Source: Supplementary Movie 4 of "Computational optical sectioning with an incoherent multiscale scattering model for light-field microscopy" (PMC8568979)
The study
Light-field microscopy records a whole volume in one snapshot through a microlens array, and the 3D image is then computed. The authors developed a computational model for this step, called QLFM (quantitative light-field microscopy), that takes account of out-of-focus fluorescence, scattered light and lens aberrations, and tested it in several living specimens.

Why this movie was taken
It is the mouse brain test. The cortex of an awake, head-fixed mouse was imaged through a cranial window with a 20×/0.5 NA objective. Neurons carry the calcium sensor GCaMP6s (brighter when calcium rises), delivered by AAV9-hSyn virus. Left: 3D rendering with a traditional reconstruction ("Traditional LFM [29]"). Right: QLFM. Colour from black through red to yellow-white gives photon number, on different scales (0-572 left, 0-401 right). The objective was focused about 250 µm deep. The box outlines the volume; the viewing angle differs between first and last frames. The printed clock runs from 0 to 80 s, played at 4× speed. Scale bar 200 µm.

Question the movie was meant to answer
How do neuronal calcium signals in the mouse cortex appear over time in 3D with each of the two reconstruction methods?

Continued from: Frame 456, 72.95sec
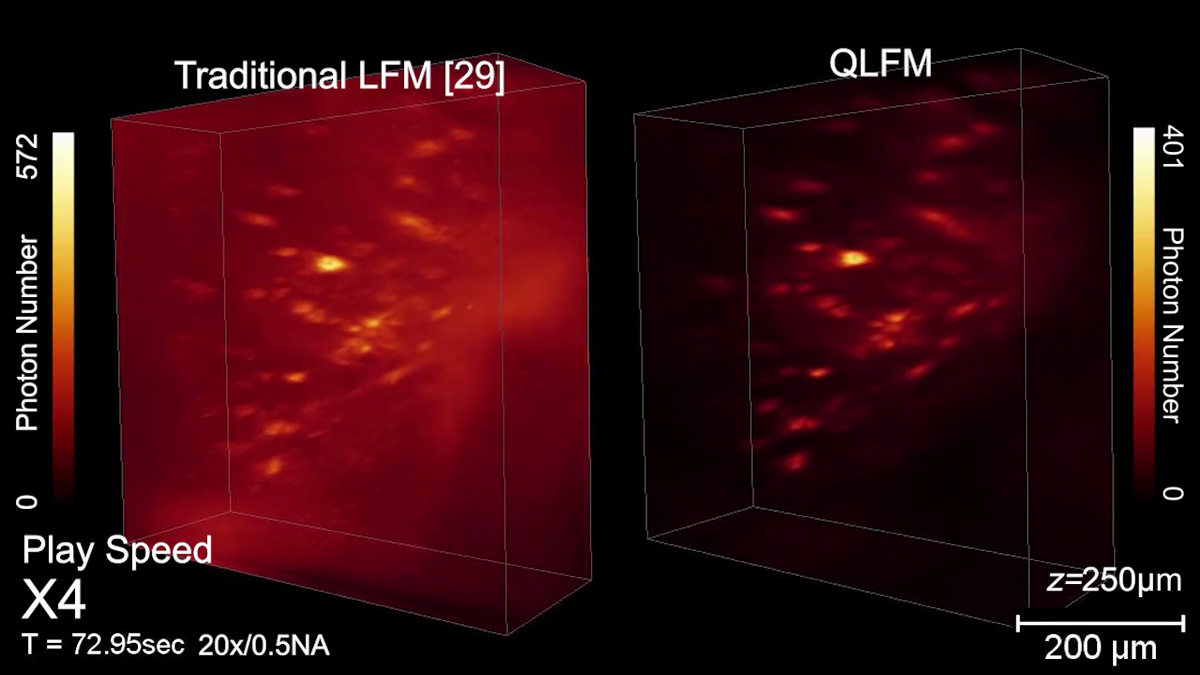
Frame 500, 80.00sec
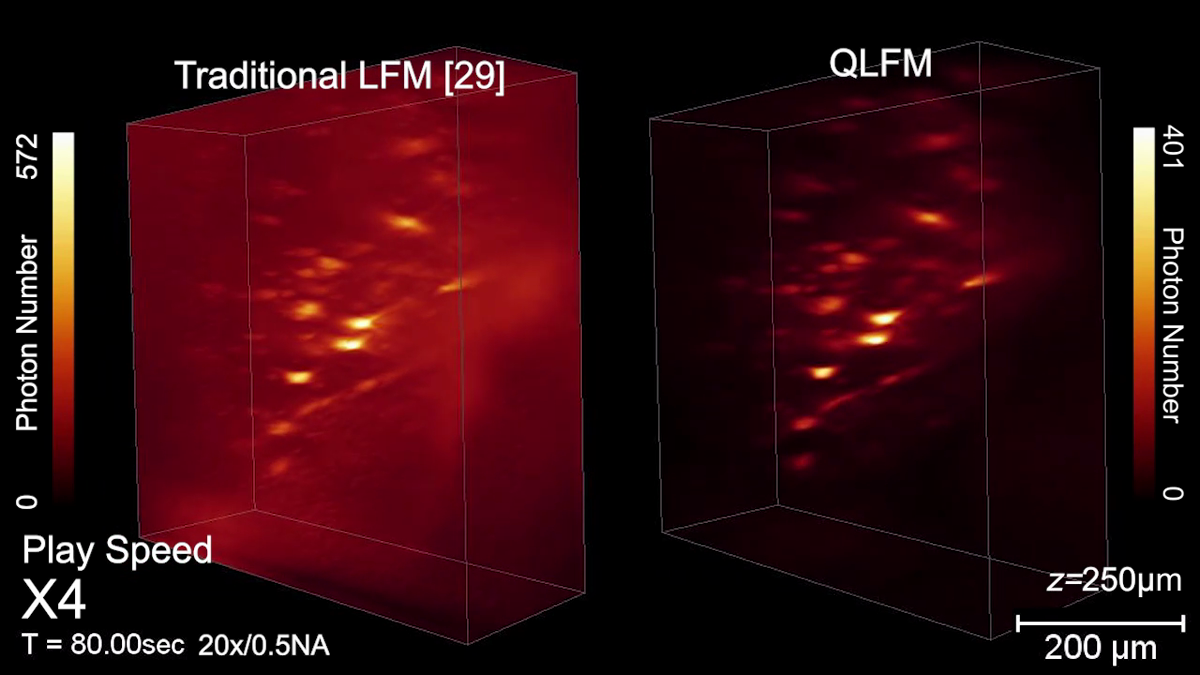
The neurons finish with another local co-activation while the cell recruited alone at 73.0 s dims steadily over several seconds, consistent with calcium clearance after its burst. The two neurons in the middle of the group light up in sequence: the long-active one steps up at about 75.8 and 76.5 s, and the central neuron follows at about 77.2 s; both stay near the top of the scale to 80 s. Their places in the volume match the pair that peaked near 60 s and rose together near 36.5 s, so the same two cells, about 45 µm apart, have now been active together three times. Repeated pairing strengthens the case for shared input, though the stagger, and earlier bouts of each cell without the other, argue against a fixed link.

Other cells follow their own courses. One toward the far edge brightens sharply by 76.5 s and decays slowly, and another on that side rises by 77.6 s, then weakens. The persistently active neuron to one side, which had declined, peaks again at 75.4 s, dims, and is bright at 80 s, suggesting repeated bursts. The tissue jerks briefly at 75.5 and 77.0 s, close to many of these onsets, so movement or arousal may have contributed. Both reconstructions show these changes. The recording therefore ends as it ran throughout: sparse, cell-specific firing with brief partial co-activation, and no sign of the whole population firing together.

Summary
Neurons in the awake mouse cortex report their recent firing through GCaMP6s: calcium enters during spikes and brightens the sensor, and clearance and slow sensor unbinding then dim it. The movie shows sparse activity moving between individual cells. A central neuron brightens at about 1.9 s, fades, rises again at 13.5 s, steps to the top of the scale at 16 s, is renewed near 19 and 22 s, and fades from about 24 to 34.6 s. Far-edge neurons are briefly bright together at 29.5 s, and at least five separated cells rise between 32.6 and 34.6 s. At 36.5 s the central neuron fires again together with a neighbour about 45 µm away, which then stays active for most of the recording. The same two cells peak together near 60 s and are bright again from about 77 s to the end at 80 s. Rises take under a second, while isolated falls typically take about two to seven seconds to halve, so only renewed rises clearly show continued firing. The whole population never brightens together.

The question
The movie answers this partly. With both reconstructions, calcium signals appear as compact, roughly soma-sized spots that brighten quickly, fade more slowly and follow separate courses, and the brightness of matching spots changes almost identically over time. In the traditional reconstruction the cells sit in haze filling much of the volume; in QLFM the background is dark and weaker neurons are easier to separate, as at 0.00, 15.87, 44.73 and 64.93 s. The movie cannot show which reconstruction is quantitatively more accurate: the display scales differ, the view rotates, and there are no traces, electrical recordings or independent imaging for reference. Agreement supports real signals, but both methods may start from the same light-field data.

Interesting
First, calcium falls slowly: isolated declines halve in about two to seven seconds, longer than the 1.8 s average reported for AAV-delivered GCaMP6s in awake mouse cortex (PMC4177405). Strong sensor expression that buffers calcium, or firing that tapers off, could explain this. I am confident of the slow falls but not the cause. Cell-attached recording during imaging, in cells with different expression levels, would test it.

Second, the central neuron and one neighbour about 45 µm away are active together near 36.5, 60 and 77 s. This could mean common input, but the central cell also fired without its neighbour at 1.9 and 13.5 s, and three episodes may be chance. Confidence is moderate that they are the same two cells and low that they share input. Longer fixed-view recordings with shuffled-time correlations, then paired recordings, would test it.

Third, the cells sometimes jump together by about 2-5 µm for a moment while the drawn box stays still, as at 22.4, 59.8 and 77.0 s, so the brain probably moved. Calcium rises begin somewhat more often around these jolts than expected by chance, although many occur without one. Movement or arousal could recruit the small groups. Confidence is low with so few jolts; tracking running, whisking and pupil size during imaging would test it.

Fourth, visible neurons lie mainly in a diagonal band, with few on one side in the nearly face-on view at 44.73 s. Uneven AAV expression, a vessel's shadow or locally silent cells could explain this. I am confident of the pattern but not the cause. Two-photon imaging with a vessel dye, then staining for GCaMP and NeuN, would separate these explanations.

